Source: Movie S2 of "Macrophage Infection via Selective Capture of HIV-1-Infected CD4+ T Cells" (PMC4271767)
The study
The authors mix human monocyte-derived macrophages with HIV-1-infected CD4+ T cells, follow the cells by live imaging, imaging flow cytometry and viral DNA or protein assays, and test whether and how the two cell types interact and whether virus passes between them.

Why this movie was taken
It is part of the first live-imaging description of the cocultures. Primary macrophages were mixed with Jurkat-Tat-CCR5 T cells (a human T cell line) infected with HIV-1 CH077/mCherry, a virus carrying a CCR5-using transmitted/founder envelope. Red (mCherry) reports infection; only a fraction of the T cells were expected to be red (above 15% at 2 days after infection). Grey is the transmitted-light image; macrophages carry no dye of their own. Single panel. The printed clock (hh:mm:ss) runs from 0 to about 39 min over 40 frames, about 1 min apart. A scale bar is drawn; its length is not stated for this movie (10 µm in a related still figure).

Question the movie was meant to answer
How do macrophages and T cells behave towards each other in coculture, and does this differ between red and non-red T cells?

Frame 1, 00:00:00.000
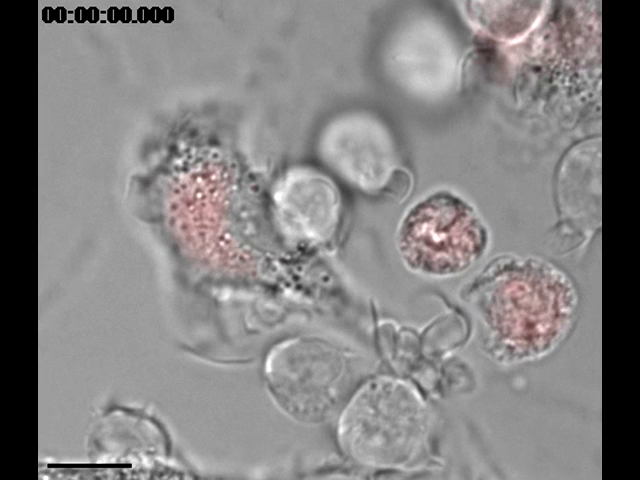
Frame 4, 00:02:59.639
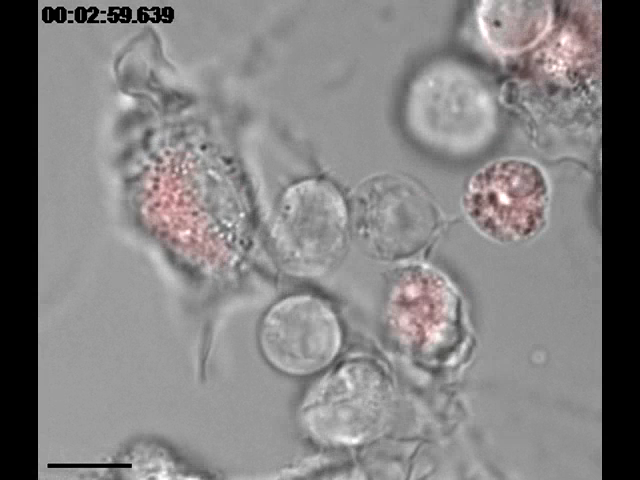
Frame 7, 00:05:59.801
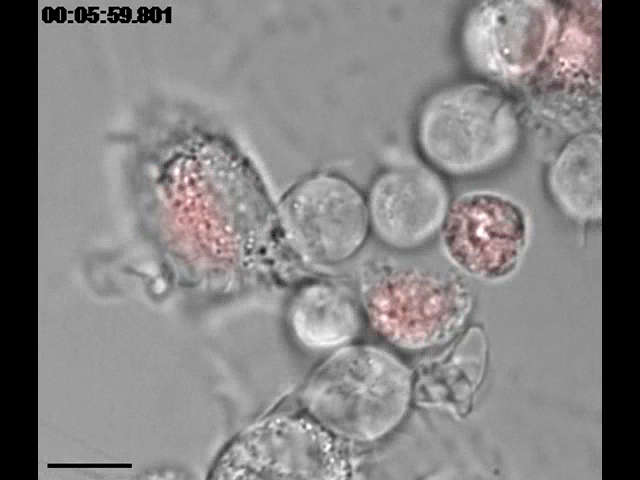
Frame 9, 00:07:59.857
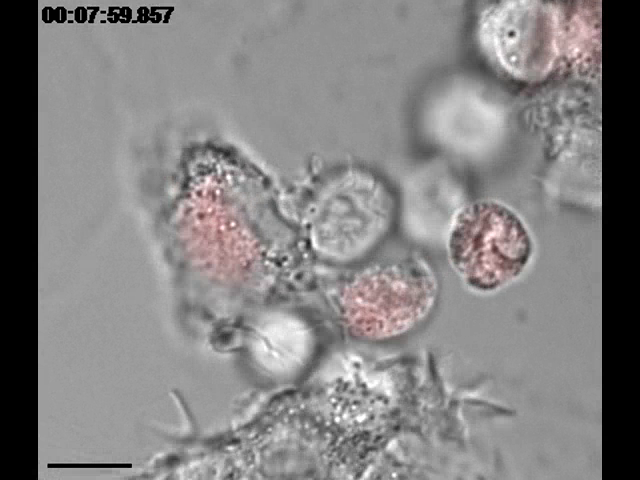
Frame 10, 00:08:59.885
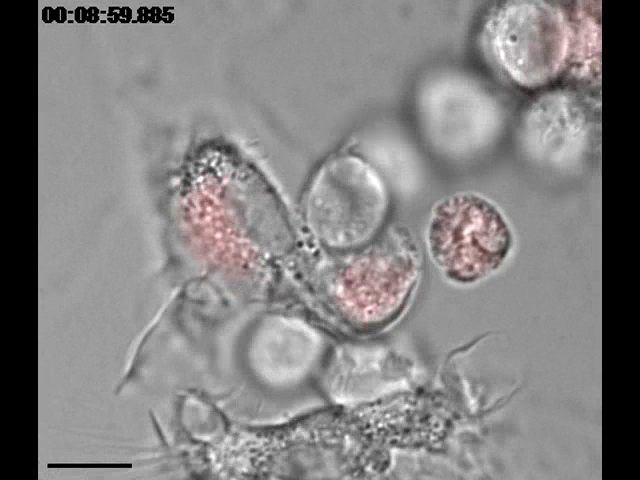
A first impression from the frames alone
The macrophage's original mCherry signal behaves like a bounded body, so it may be an earlier meal. Seen: at frame 1 the signal is already a crescent with a sharp edge against an unlabelled oval, and granular cytoplasm around it is unlabelled. From about frame 20 it packs beside the newcomer as a lobe of similar size, with a nearly straight border to the unlabelled cap and a seam that reappears at frames 35 and 39. Established: freely diffusing cytosolic mCherry would be expected to fill the thick cytoplasm. Inference: the signal is more probably enclosed material, perhaps an earlier T cell, than expression or free release by the macrophage. The one macrophage could then be handling three bodies in series. Thin, weakly detected cytoplasm could partly mimic confinement.

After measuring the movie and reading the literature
A macrophage already holding red T-cell material
In one filmed macrophage, a confined patch of the infected T cells' red signal is present before any capture is seen, most likely from an earlier swallowed T cell, although this film cannot prove that it is enclosed.

The deciding tests cannot be run on this movie: no membrane dye, depth stack, bleaching or separate cell label exists. What follows concerns one macrophage.

It is red before it is seen to capture anything. At frame 1 a compact crescent lies against an unlabelled oval. It has the brightness of the free infected T cells but more total red than either (174k against 126k and 89k). The oval reads near zero and the granular cap nearly so. Confinement is therefore real within a display clipped at zero, a clip severe enough to lose a whole infected T cell that leaves focus at frame 16.

Several results go against a bounded body. The crescent has no rim in transmitted light, and its edge is blurrier than that of most T cells. A red bridge joins it to the newcomer at frames 14-15. The seam is strong only at frames 17-18 (valley/peak 0.12-0.19), fades to about 0.9 by frame 33, partly returns at 35-36, and at 39 is mainly a transmitted-light line. Crescent and oval moved together only weakly. One of the two other macrophages in the field is also red from frame 1, so red is not peculiar to this cell.

I still favour an earlier meal, about 62%. mCherry fills the red T cells without a central hole, so reporter free in the macrophage should enter its nucleus, yet the nucleus-like oval is excluded. In one of two other movies, S1, swallowed T cells stay as separate bodies, although neither movie shows a compact patch before the first uptake. The third T cell keeps its dimmer signal for the five frames after joining.

Fusion with an infected T cell is the main rival, about 22%. It is published for Jurkats and macrophages as a strong homogeneous signal (PMC10067447), which is not seen here, but the bridge and fading seam keep it open. Reporter made by the macrophage is unlikely because imaging began immediately after mixing, and infected macrophages at day 3 are filled with signal.

The source paper already contains the main point. Its text says two T cells are engulfed in Movie S2; its movie list says three. Three matches the crescent plus the arrivals, by my inference. Fig. S1L shows macrophages with several T cells, and Fig. 1A shows serial meals. The small remainder is that one of the three was probably inside before filming began.

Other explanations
1. Macrophage cytoplasm made red by fusion with an infected T cell: about 22%. For: R5 envelope with CCR5 T cells; published contact before fusion under 20 min (PMC10067447); no rim; red bridge at frames 14-15 and fading seam. Against: published fusion gives strong homogeneous signal through the fused cell, while oval and cap read near zero here; the third lobe keeps its own level for five frames. Clipped display weakens these objections.

2. T cell or debris above or below the macrophage: about 8%. For: widefield; co-movement only weak. Against: the patch stays beside the oval throughout and bends round it.

3. Reporter made by the macrophage: about 5%. For: 1 of 2 neighbouring macrophages is also red from frame 1. Against: cells were 'immediately imaged' after mixing; day-3 GFP+ macrophages in Fig. 3C are filled with signal.

4. Autofluorescence or display artefact: about 3%. Against: lower macrophage at zero, granular cap nearly unlabelled. The red upper-right neighbour means absence elsewhere is 1 of 2, not general.

Whether the lobes share contents is not determined: seam fading fits widefield overlap or mixing.

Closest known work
Nearest, opened: PMC4271767 (source). Same: serial engulfment of infected T cells, several T cells in one macrophage, and S2 listed as three. Left as new: only that one of the three is probably already inside at frame 1.
PMC10067447 (opened, passages): Jurkat-macrophage fusion versus phagocytosis; fusion gives homogeneous GFP, phagocytosis dominates with 7-day infected, mostly apoptotic Jurkats. Same cell types, different virus; source of the main rival.
PMC6867896 (opened, passages): fusion as the transfer route to dendritic cells and osteoclasts; no phagocytosis seen there.
PMC9182568 (opened, passages): two-step T cell-macrophage fusion, contrasted with phagocytosis.
PMC4622648 (opened, passages): one mouse macrophage ate five antibody-coated Daudi cells within about 15 min; same serial eating, different target.
PMC4241569 (could not be opened; cited): SIV DNA in myeloid cells through phagocytosis of T cells.

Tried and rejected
First radial edge-width script gave no values; replaced by spoke profiles, which depend on the chosen centre and are only a rough comparison. Intensity conservation on merging cannot settle mixing, since merged red rises by about a quarter. Two-lobe fitting failed at frame 16, divides the merged blob by construction, and is unreliable after frame 35 when the third cell joins. Co-movement of crescent and oval/cap was tested as evidence for being inside and rejected as evidence: r 0.59 and 0.16 over 12 steps with poor matches. My earlier control 'other macrophages have no red' was narrowed to 1 of 2 after measuring the upper-right neighbour. The third cell's near disappearance at frames 16-17 is loss of focus.

